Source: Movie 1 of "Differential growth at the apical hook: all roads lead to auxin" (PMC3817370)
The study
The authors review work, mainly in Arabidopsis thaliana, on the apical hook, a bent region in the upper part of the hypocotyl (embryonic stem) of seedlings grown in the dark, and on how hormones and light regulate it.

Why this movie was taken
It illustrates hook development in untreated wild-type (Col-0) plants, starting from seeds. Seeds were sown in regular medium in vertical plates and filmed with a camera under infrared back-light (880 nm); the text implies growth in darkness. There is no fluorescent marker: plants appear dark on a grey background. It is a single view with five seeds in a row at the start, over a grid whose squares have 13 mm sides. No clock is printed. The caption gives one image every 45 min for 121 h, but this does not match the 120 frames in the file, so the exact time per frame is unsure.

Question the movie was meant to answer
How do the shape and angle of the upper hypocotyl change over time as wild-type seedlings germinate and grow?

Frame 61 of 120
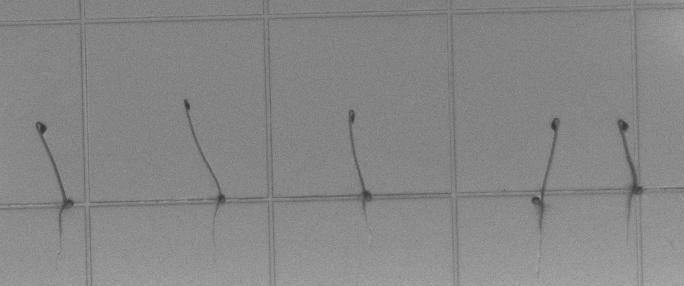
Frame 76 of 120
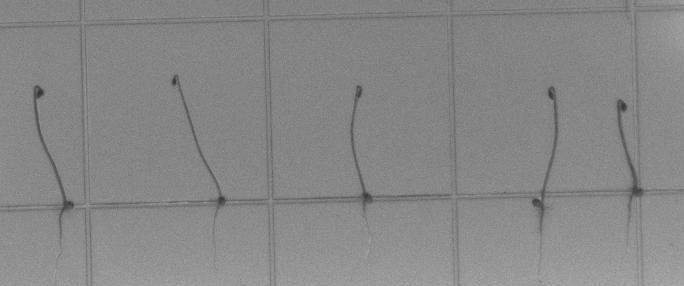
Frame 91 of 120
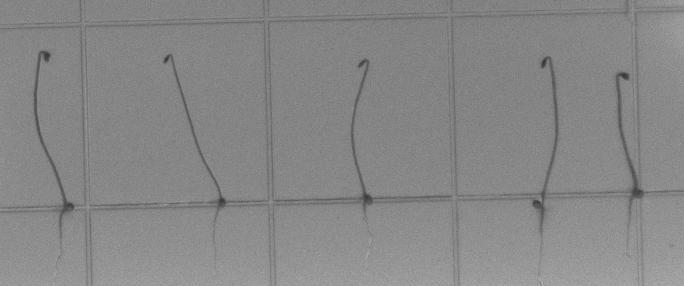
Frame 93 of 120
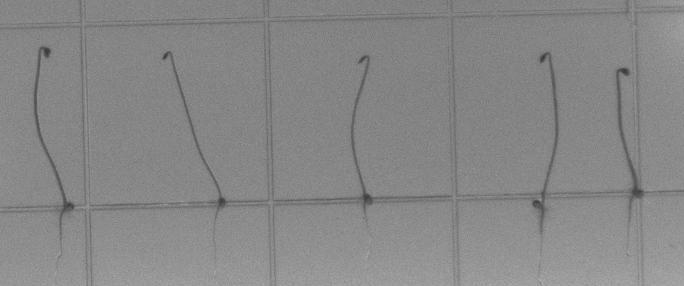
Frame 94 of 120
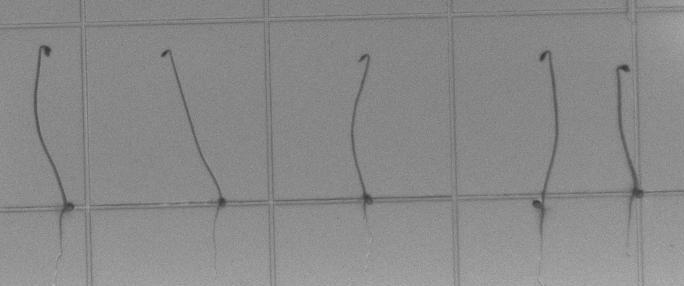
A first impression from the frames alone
Upper stem bends toward whichever side carries the cotyledons, and the direction changes after the hook changes side. In the frames, every seedling first leans away from its cotyledons, and its upper stem then curves toward them. The first, third and fourth pass vertical, so righting from a lean cannot be the whole story. Two seedlings act as natural perturbations. The third bends toward its original cotyledon side until about frame 82, its hook changes side around frames 81-88, and its new upper stem then bends the other way, giving a serpentine stem. The second stops righting itself once its cotyledons come to lie on the leaning side. Inference: cells leave the hook with some curvature remaining, so the stem records the past azimuth of the hook like a strip chart. Alternatives are gravitropic overshoot, circumnutation, or a torsion that moves both hook and stem without either causing the other.

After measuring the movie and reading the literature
Seedling stem bends often match cotyledon side
In five dark-grown seedlings the stem just below the apical hook mostly bent toward the side where the cotyledons hung and kept that shape, but of the two seedlings whose hook changed side only one then bent the new way, so the movie does not show that the hook steers the stem.

The claim that the hook steers the stem below it needs hookless and agravitropic lines, a second camera and many hook side changes. None is available. The movie's own test, two seedlings whose hooks changed side, came out one for and one against.

A seedling in the dark carries its cotyledons on a bent tip, the apical hook. After correcting a shift shared by grid and plants, all five seedlings first lean 13-27 degrees away from their cotyledons, then turn toward them. Simple righting predicts that first turn too, in five of five. Three of five clearly pass vertical by about frame 80; the fifth does so late and weakly, and the second never. Bends form close below the hook and are kept, older stem holding its angle to 1-2 degrees. So the stem does record how its growing zone bent.

Kept curvature matches cotyledon side in 32 of 38 clearly curved segments and righting in 26 of 38. Where the two disagree, cotyledon side wins 8 of 10, but only 4 of 8 if curvature is set 8 frames earlier. In the second seedling righting does better. The segments come from just five plants.

In the third seedling the cotyledons cross the stem at frames 82-83 and the new stem turns from about frame 93. All four later segments curve the new way. However, the stem then leaned 17 degrees right, so gravity predicts the same reversal, and rightward turning had slowed by frame 72. In the second, righting ended at frames 62-64, before the cotyledons crossed at frame 66, and the stem grew straight at -17 degrees for about 54 frames. It neither bent toward the new side nor righted itself, so gravity alone fails as well. Plate contact or motion in depth is untested. Older bends kept their shape, which excludes twisting of the whole stem but not local twisting at the tip.

The source review, now read in full with all four figures, does not report these bends. Figure 4 shows the hook's bend spreading down the stem during opening, a likely part of the late bends. The nearest paper opened, PMC6105228, already reports that hook position changes gravitropic bending, but with easier bending away from the cotyledons. The righting and overshoot here go toward them, in five plants and without controls.

My reading, about 60% likely, is correction of a lean mixed with a known kind of hook-position effect and hook opening. Which of these causes the bends remains untested.

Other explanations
1. Gravitropism with overshoot only (about 20%). For: first righting in 5 of 5 and S3's reversal have the right sign; better than cotyledon side in S2 (4/5 v 3/5); overshoot of -10 +/- 10 deg is published for cotyledon-down hypocotyls. Against: S2 holds -17 deg uncorrected for ~54 frames; S1 moves further from vertical after frame 104; almost no overshoot is published when bending toward the cotyledons.
2. Hook azimuth causes the bend, strip chart (about 15%). For: 32 of 38 segments; S3 reverses ~10 frames after its flip. Against: S2 after its flip, slowing before the flip in S3, basal segments, gravity confound.
3. Torsion or slow nutation turning hook and growing zone together (about 5% alone). For: both flips pass through an end-on hook. Against rigid twisting of the whole stem: older bends keep their projected shape. Local torsion near the apex not excluded with one camera.
4. Hook opening spreading the bend down the stem: fits the late bends of S1, S4 and S5, and Figure 4 shows such spreading in light; cannot give the righting of frames 55-80. Contributor, no separate share.
5. Contact with agar or plate: may hold S2's straight lean; untested.
6. Camera artefact: rejected; grid and plants shift together and old midlines stay put.

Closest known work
Nearest: PMC6105228 (opened at passages), Yamamoto et al. 2017, angle and curvature along etiolated Arabidopsis hypocotyls during gravitropism. Same: hook position alters bending; autostraightening. Differs: 6 h after a 90-degree turn, free of agar, no hook flips; bending and overshoot greater toward the convex side (cotyledons down: lowest angle -10 +/- 10 deg, n=8; up: 8 +/- 7, n=3). It cites Khurana, Best & Poff 1989 as first report; not found by search, not read. Left as new: days-long growth without turning, kept curvature, two natural hook flips, and a bend sign opposite to the known preference, in five plants.
PMC12013712 (opened at passages): KIPK/KIPKL1 suppress overbending; scores bending by cotyledon position. No hook-flip history.
PMC5140061 (opened at passages): nutation kinematics, bending versus torsion. Not about hooks.
PMC12451244 (opened at passages): Averrhoa leaf with travelling hook; bending at the base of the growth zone. Different organ, hours-long oscillation.
PMC3986542 (opened at passages): pea hook on clinostat and in an agravitropic mutant; hook and epicotyl bend on the cotyledon side. Epicotyl, no change of side.
PMC7586739 (not opened, search abstract only): compound-leaf rachis curves, then straightens.

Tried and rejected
Drift or splice as cause. Background subtraction left grid ghosts; replaced by a median ridge filter. Angle windows further from the apex gave the same course in S1-S4 and a weaker late bend in S5. Whole-stem twisting rejected by constant old-stem angles. 'S2 stops righting because the cotyledons came to the leaning side' rejected on order of events. Varying threshold and birth time: cotyledon side ties or beats gravity in all settings, but only ties at 8 frames earlier with the 0.15 threshold. Cotyledon offsets in the last frames near the top grid line not relied on.

